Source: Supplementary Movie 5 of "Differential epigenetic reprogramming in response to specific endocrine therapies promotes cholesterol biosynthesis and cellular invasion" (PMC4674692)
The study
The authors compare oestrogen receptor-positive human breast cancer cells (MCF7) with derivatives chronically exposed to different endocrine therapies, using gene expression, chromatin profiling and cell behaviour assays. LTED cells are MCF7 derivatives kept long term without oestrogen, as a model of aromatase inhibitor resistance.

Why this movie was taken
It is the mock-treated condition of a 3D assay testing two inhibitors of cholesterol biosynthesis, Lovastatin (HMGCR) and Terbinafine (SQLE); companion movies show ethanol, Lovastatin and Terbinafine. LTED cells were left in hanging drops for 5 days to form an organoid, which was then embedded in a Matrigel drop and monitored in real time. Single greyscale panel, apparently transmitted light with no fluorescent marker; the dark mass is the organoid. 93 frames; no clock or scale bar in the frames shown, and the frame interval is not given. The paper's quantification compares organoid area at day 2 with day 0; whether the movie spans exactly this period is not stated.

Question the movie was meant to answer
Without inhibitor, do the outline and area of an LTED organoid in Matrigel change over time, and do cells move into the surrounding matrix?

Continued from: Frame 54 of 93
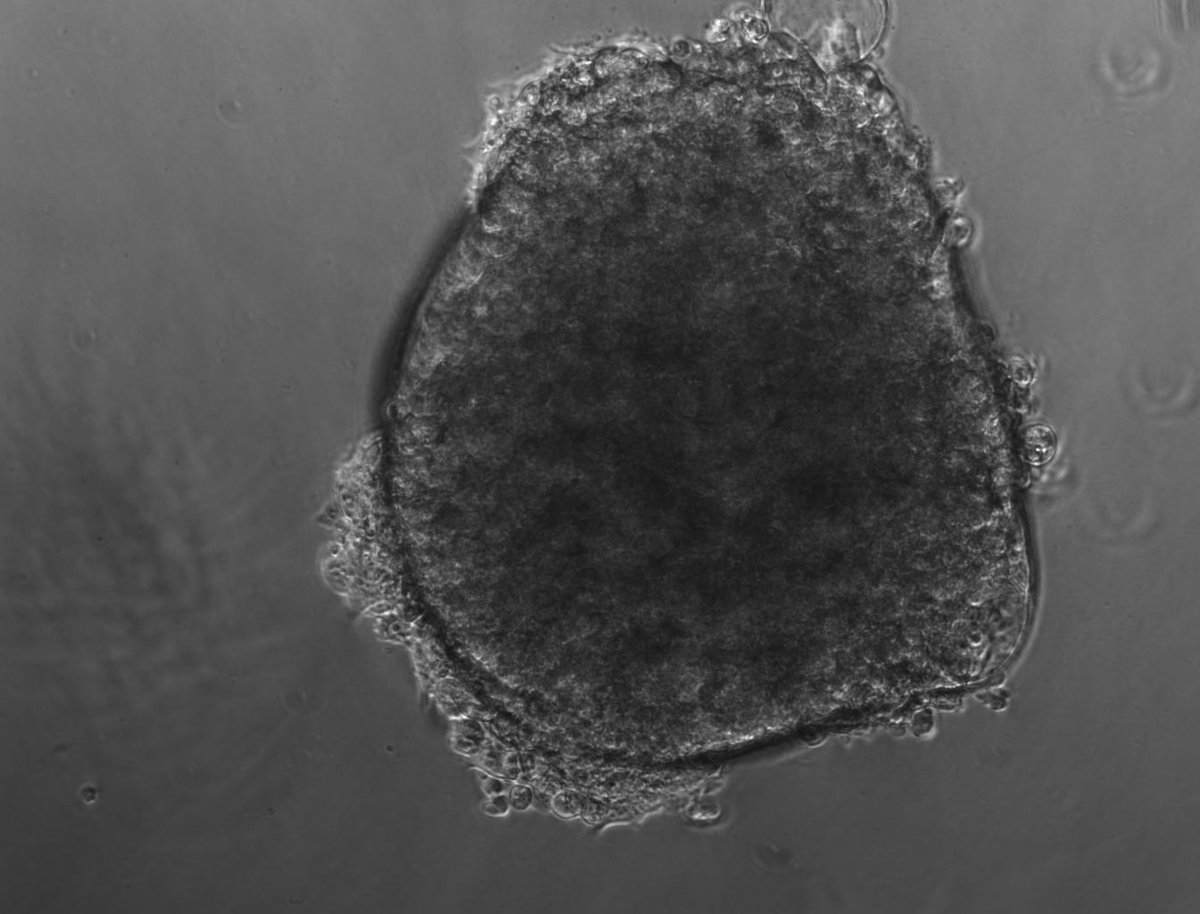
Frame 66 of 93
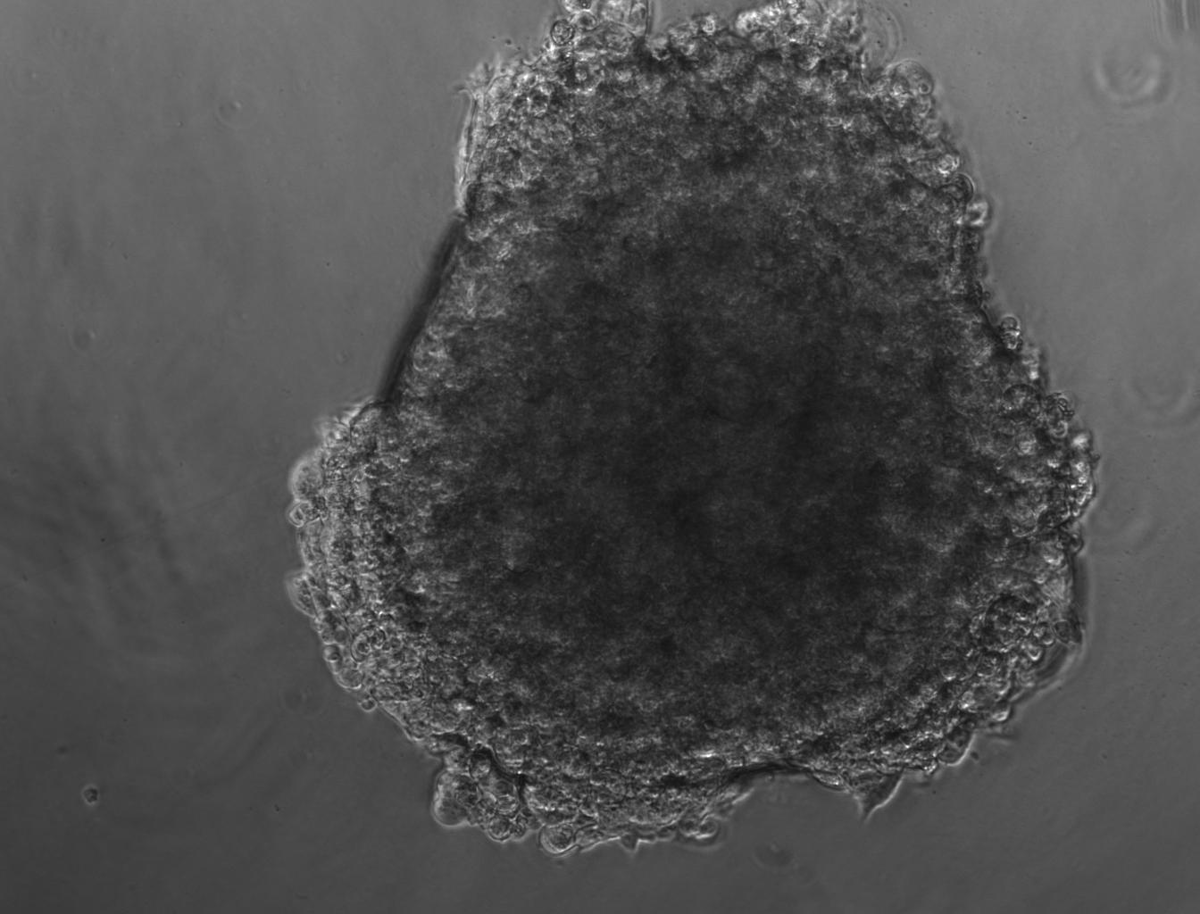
The LTED cells are now spreading outward as one nearly continuous multicellular front. The left and lower-left bands thicken and join, while the lower-right bulge, at first a smooth-walled pocket with rounded cells inside, becomes a broad, cell-rich rim, widening the organoid by about a tenth. Out-of-focus gel bodies to the right barely move as this edge approaches them, so bulk drift is a poor explanation. Collective migration probably drives the spread, with proliferation possibly adding cells.

The dark line dividing the left bands from the main body fades, and curved rows of cells replace it, suggesting that deeper cells join the front, though focus also affects that line. On the right flank a cluster of rounded cells stays in place, grows, and is taken into the front as the rim reaches it, so these are emerging cells and not gel bodies; some granular ones may be dying.

A pointed tip at the lower right extends and disappears, and a later one forms nearby, consistent with exploratory actin-based protrusion. The smooth left stretch flattens without releasing cells. The top leaves the field, hiding its full growth; no long strands are visible.

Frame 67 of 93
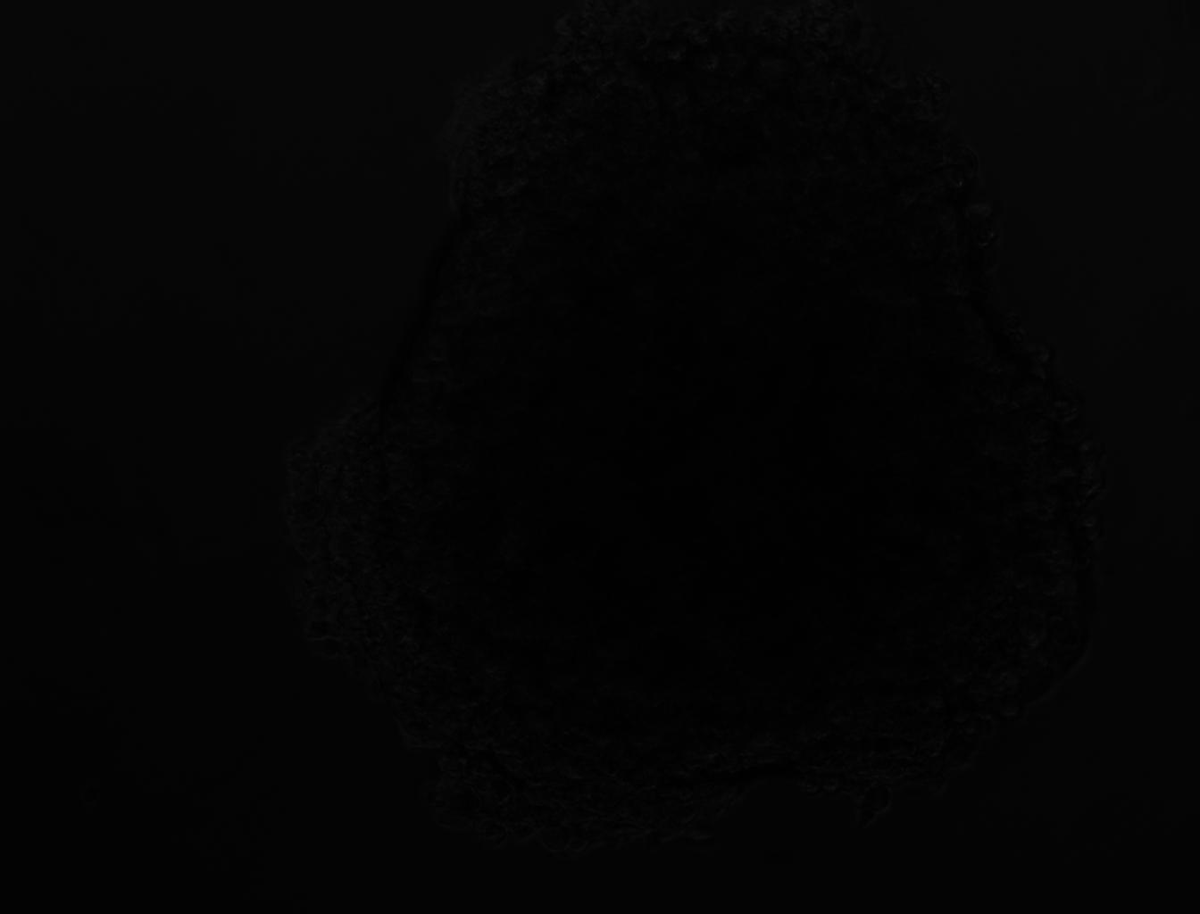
The LTED organoid holds its shape over this single step, and its multicellular front neither retreats nor advances clearly. The sudden darkness covers tissue and cell-free gel alike, so it reflects lost illumination, not cell death or thickening. With brightness restored, the left, lower and right margins lie within about one per cent of their previous positions, and a gel body at the lower left stays put, leaving no sign of bulk drift.

The pointed protrusion at the lower right now looks blunter and more rounded, perhaps because its actin-based tip has partly retracted, but the dim image cannot resolve this securely. The smooth left stretch still releases no cells.

A dark boundary is again visible between the left band and the main body. That weakens the earlier suggestion that deeper cells had joined the front there: the line's fading may have been mostly a focus effect. The bands remain cohesive, with no long strands.

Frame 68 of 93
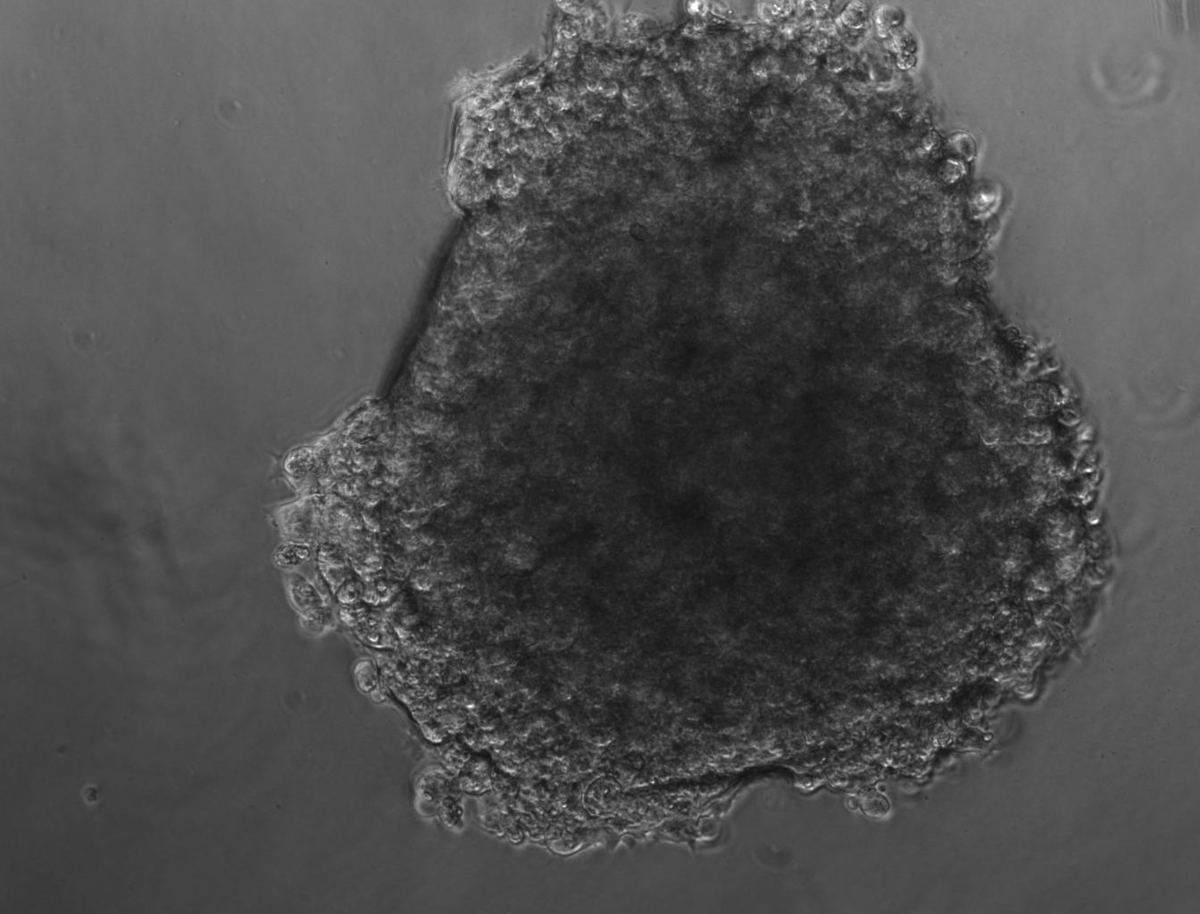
The LTED front is still creeping outward, too slowly to stand out in one step. Compared with the last well-lit view two frames earlier, the left band and the right rim each lie about two per cent of the organoid's width farther out, while the lower-left gel body has not moved; a slight focus change may add to this. The tissue's texture also returns intact with full light, so the brief darkness was lost illumination and not a collapse or wave of death.

The clearer view resolves rounded, cell-sized bodies along the left band, right flank and top, some bulging from the edge but still touching their neighbours. The cells therefore probably keep enough adhesion to spread as a sheet, though some of these bodies could be dying or being shed. At the lower right, the projection still ends in rounded bodies, which suggests an attached cell or two more than a thin actin-rich tip.

The dark line inside the left band fades again within one step, supporting an optical cause; it cannot show whether deeper cells have joined the front. The smooth left stretch remains closed, and no long strands are visible.

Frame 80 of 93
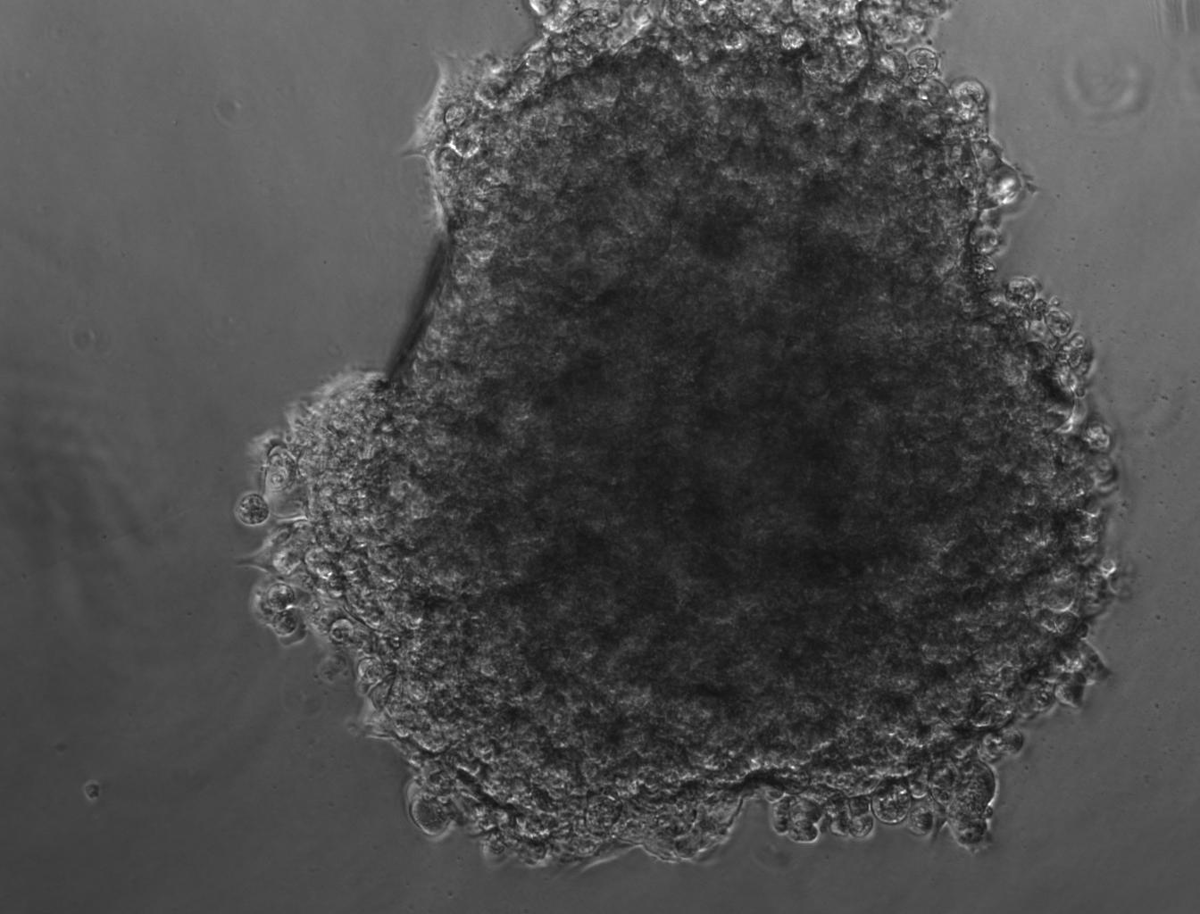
The LTED front is loosening into individually motile cells while still advancing as a sheet. The left band creeps a few per cent of the organoid's width farther into the Matrigel, while the lower-left gel body stays put, so drift does not explain it. At its edge one cell stretches out, almost separated, then is back against the band as a rounder cell; just below, a small cluster regroups and briefly sends out a point. Such reversible excursions suggest live cells testing the matrix with actin-based protrusions while weak adhesions still hold them, making shedding or death less likely for these cells. One granular round cell now sits barely attached.

Fine spikes appear on the left band and upper-left shoulder, and round cells line the underside, building a small lobe at the lower right. The smooth left stretch shortens by about a fifth, probably overgrown from its ends. A blurred gel body at the upper right drifts inward, so cells there may be pulling on the matrix. No long strands form.

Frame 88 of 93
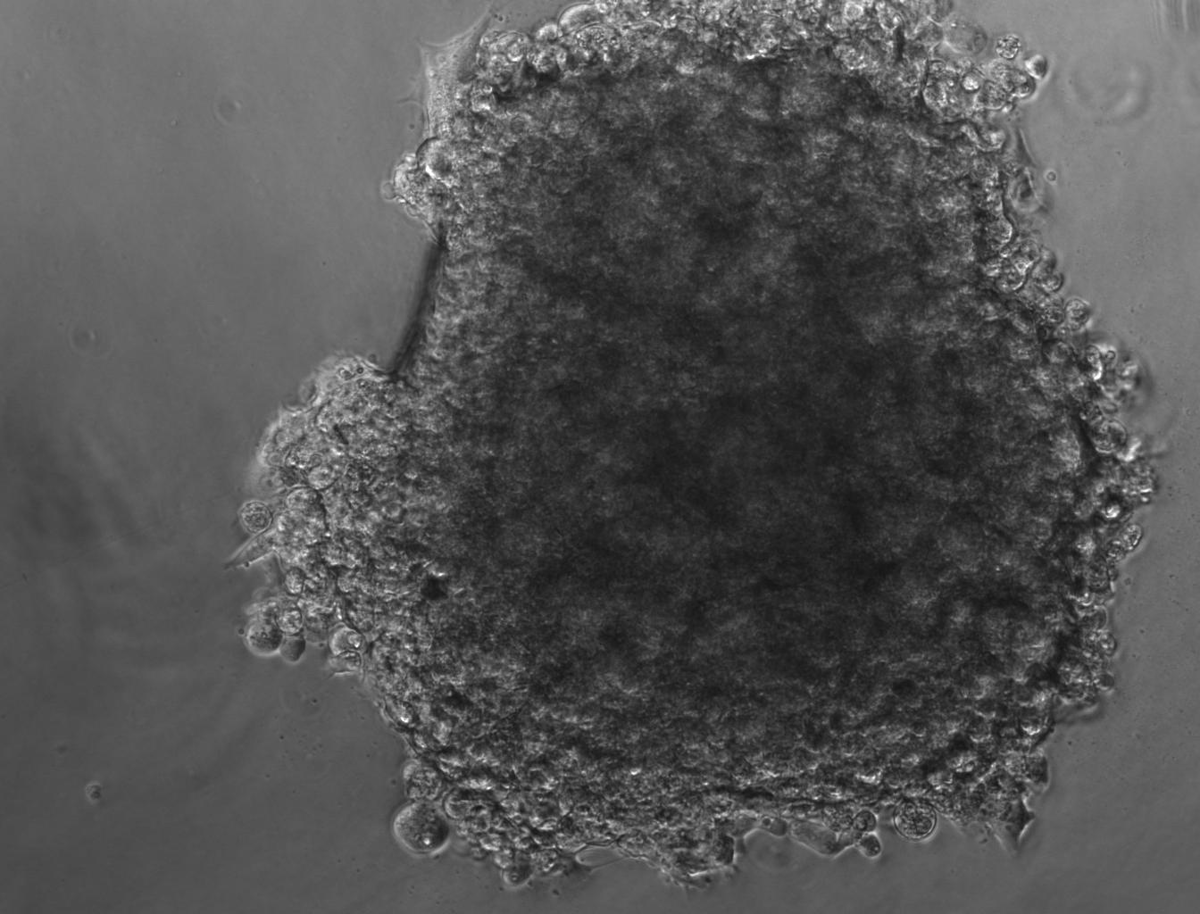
The LTED front now advances mainly on its right side, while the left band holds its position but keeps reshaping. The right margin moves outward by about four per cent of the organoid's width, and rounded cells fill much of the notch below the upper-right shoulder, where a cluster also bulges into the gel. Distant left-hand gel bodies stay put, so local spreading explains this better than drift. Collective migration remains likely; division could supply cells, but none is resolved.

At the lower right, a pointed projection lengthens, then a rounded cell and later an elongated one sit at the edge before the margin closes up. Retraction fits reversible probing, though loss from focus is possible. The left band sends out straight spikes, probably actin-based, yet gains little ground, so protrusion alone does not guarantee advance.

A new lobe of round cells emerges late beside the smooth left stretch, which shortens slightly, supporting overgrowth from its ends. Most cells remain attached, and no long strands form.

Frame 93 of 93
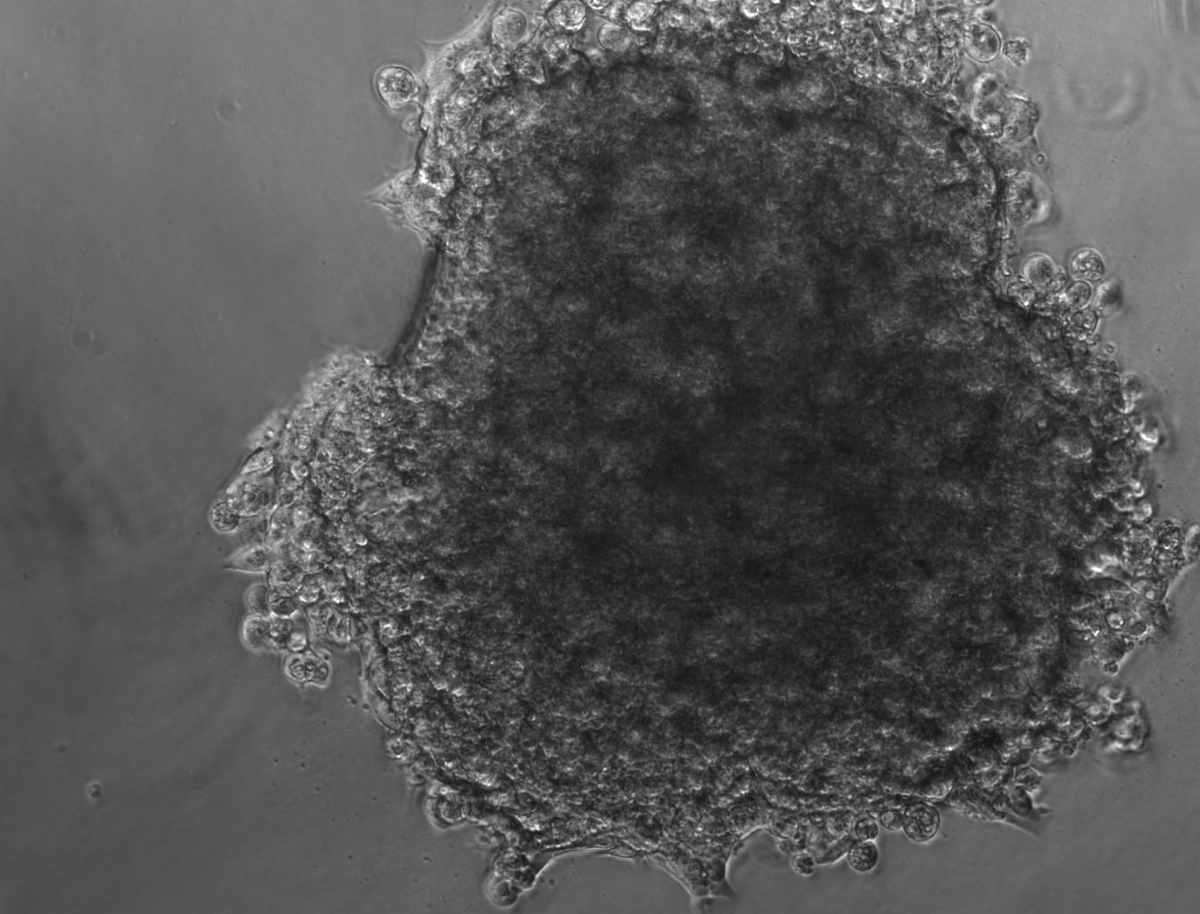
The LTED organoid ends the movie still probing the Matrigel, with cells exchanging between free and attached states at its edge. Below the left band, a round cell separates and stays clear of the tissue for several frames, then lies against the band again. At the lower right, a blurred body drifts outside the margin before a cell cluster appears against the edge there, possibly the same cells returning. Such returns suggest weak, renewable adhesions.

The right margin pushes out in one place to the edge of the field, while the lower-left gel body stays put, supporting local migration over drift. Along the bottom, pointed projections persist and the margin between them becomes a smooth concave arc, as expected if cells anchored to the gel at the tips hold it under actomyosin tension. The lobe by the smooth left stretch turns from rounded to spiky, and the stretch shortens slightly.

The right-side notch opens again, exposing a smooth edge, so its earlier filling was not lasting, though focus may contribute. Without inhibitor, cells have spread mainly as attached groups, with no long strands.

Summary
LTED cells begin as a cohesive epithelial body, probably held together by E-cadherin junctions and actomyosin tension. Times are frame numbers because no clock is shown.

Between frames 1 and 7 the organoid contracts and rounds up while nearby gel bodies move inward, so surface and Matrigel are probably coupled. From frame 10 it re-expands slightly, then elongates. Until about frame 36, its surface mainly forms blisters that fill, deflate and reappear, probably through local fluid transport and leakage.

By frame 48 the surface loosens at separate sites. By frame 54 multicellular bands emerge with pointed tips, and by frame 66 they form an almost continuous front that keeps creeping outward. Collective migration probably drives this, perhaps with proliferation, although no division was resolved. From frame 80 to frame 93 edge cells stretch, separate and rejoin, suggesting weak, renewable adhesions. The darkness in frames 1–6 and the dark frame 67 were optical, so they say nothing about thickness or cell death.

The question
Partly answered. The outline clearly changes: smooth and closed apart from blisters in frames 1–29, rough by frame 48, and lobed with spikes in frames 66–93. Projected area, blisters included, falls by nearly a fifth from frame 1 to frame 7, returns to its starting value around frame 45, then reaches at least 1.3 times that value by frame 66 and 1.7 times by frame 93. The last two are minimum estimates, since tissue leaves the field.

Cells do move into the surrounding matrix, mostly as attached groups with occasional detached cells and no long strands. Frames 54, 66, 80 and 93 show this best. Unknown timing prevents matching to day 2, and one untreated organoid cannot show inhibitor effects or dependence on cholesterol synthesis.

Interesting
1. The organoid contracts and the gel moves inward before cells emerge (frames 1–7). The ethanol, Lovastatin and Terbinafine companion organoids also shrink by roughly a fifth within about ten frames, so neither inhibitor visibly blocks this phase. Early traction could remodel the matrix or prime invasion, but gel motion alone does not prove pulling: around glioblastoma spheroids, collagen contracts inward before migration even when the spheroid expands (PMC11069407). Tracking beads around live and fixed organoids, with myosin II or β1-integrin inhibition, would test this.

2. Surface blisters repeatedly fill and deflate (frames 7–36), mostly before cells emerge. They could reflect ion-driven fluid transport with a leaky surface layer, or damaged, swelling cells. Cells later emerge at the top, beside a persistent blister, and at the lower right, where a smooth-walled pocket held rounded cells (frames 50–62), but the left-flank band had no large blister before it. Turnover is clear; mechanism and any link to exit are uncertain. Fluorescent dextran, viability dye and ion-transport inhibitors would separate these.

3. Exit is patchy: one smooth left stretch persists to frame 93, shortening by nearly two fifths since frame 66, apparently overgrown from its ends. Cells there may have stronger junctions or tension, or face different gel. Persistence is clear; cause is a guess. Live E-cadherin and actin reporters, laminin staining and laser cutting of that edge could test it.

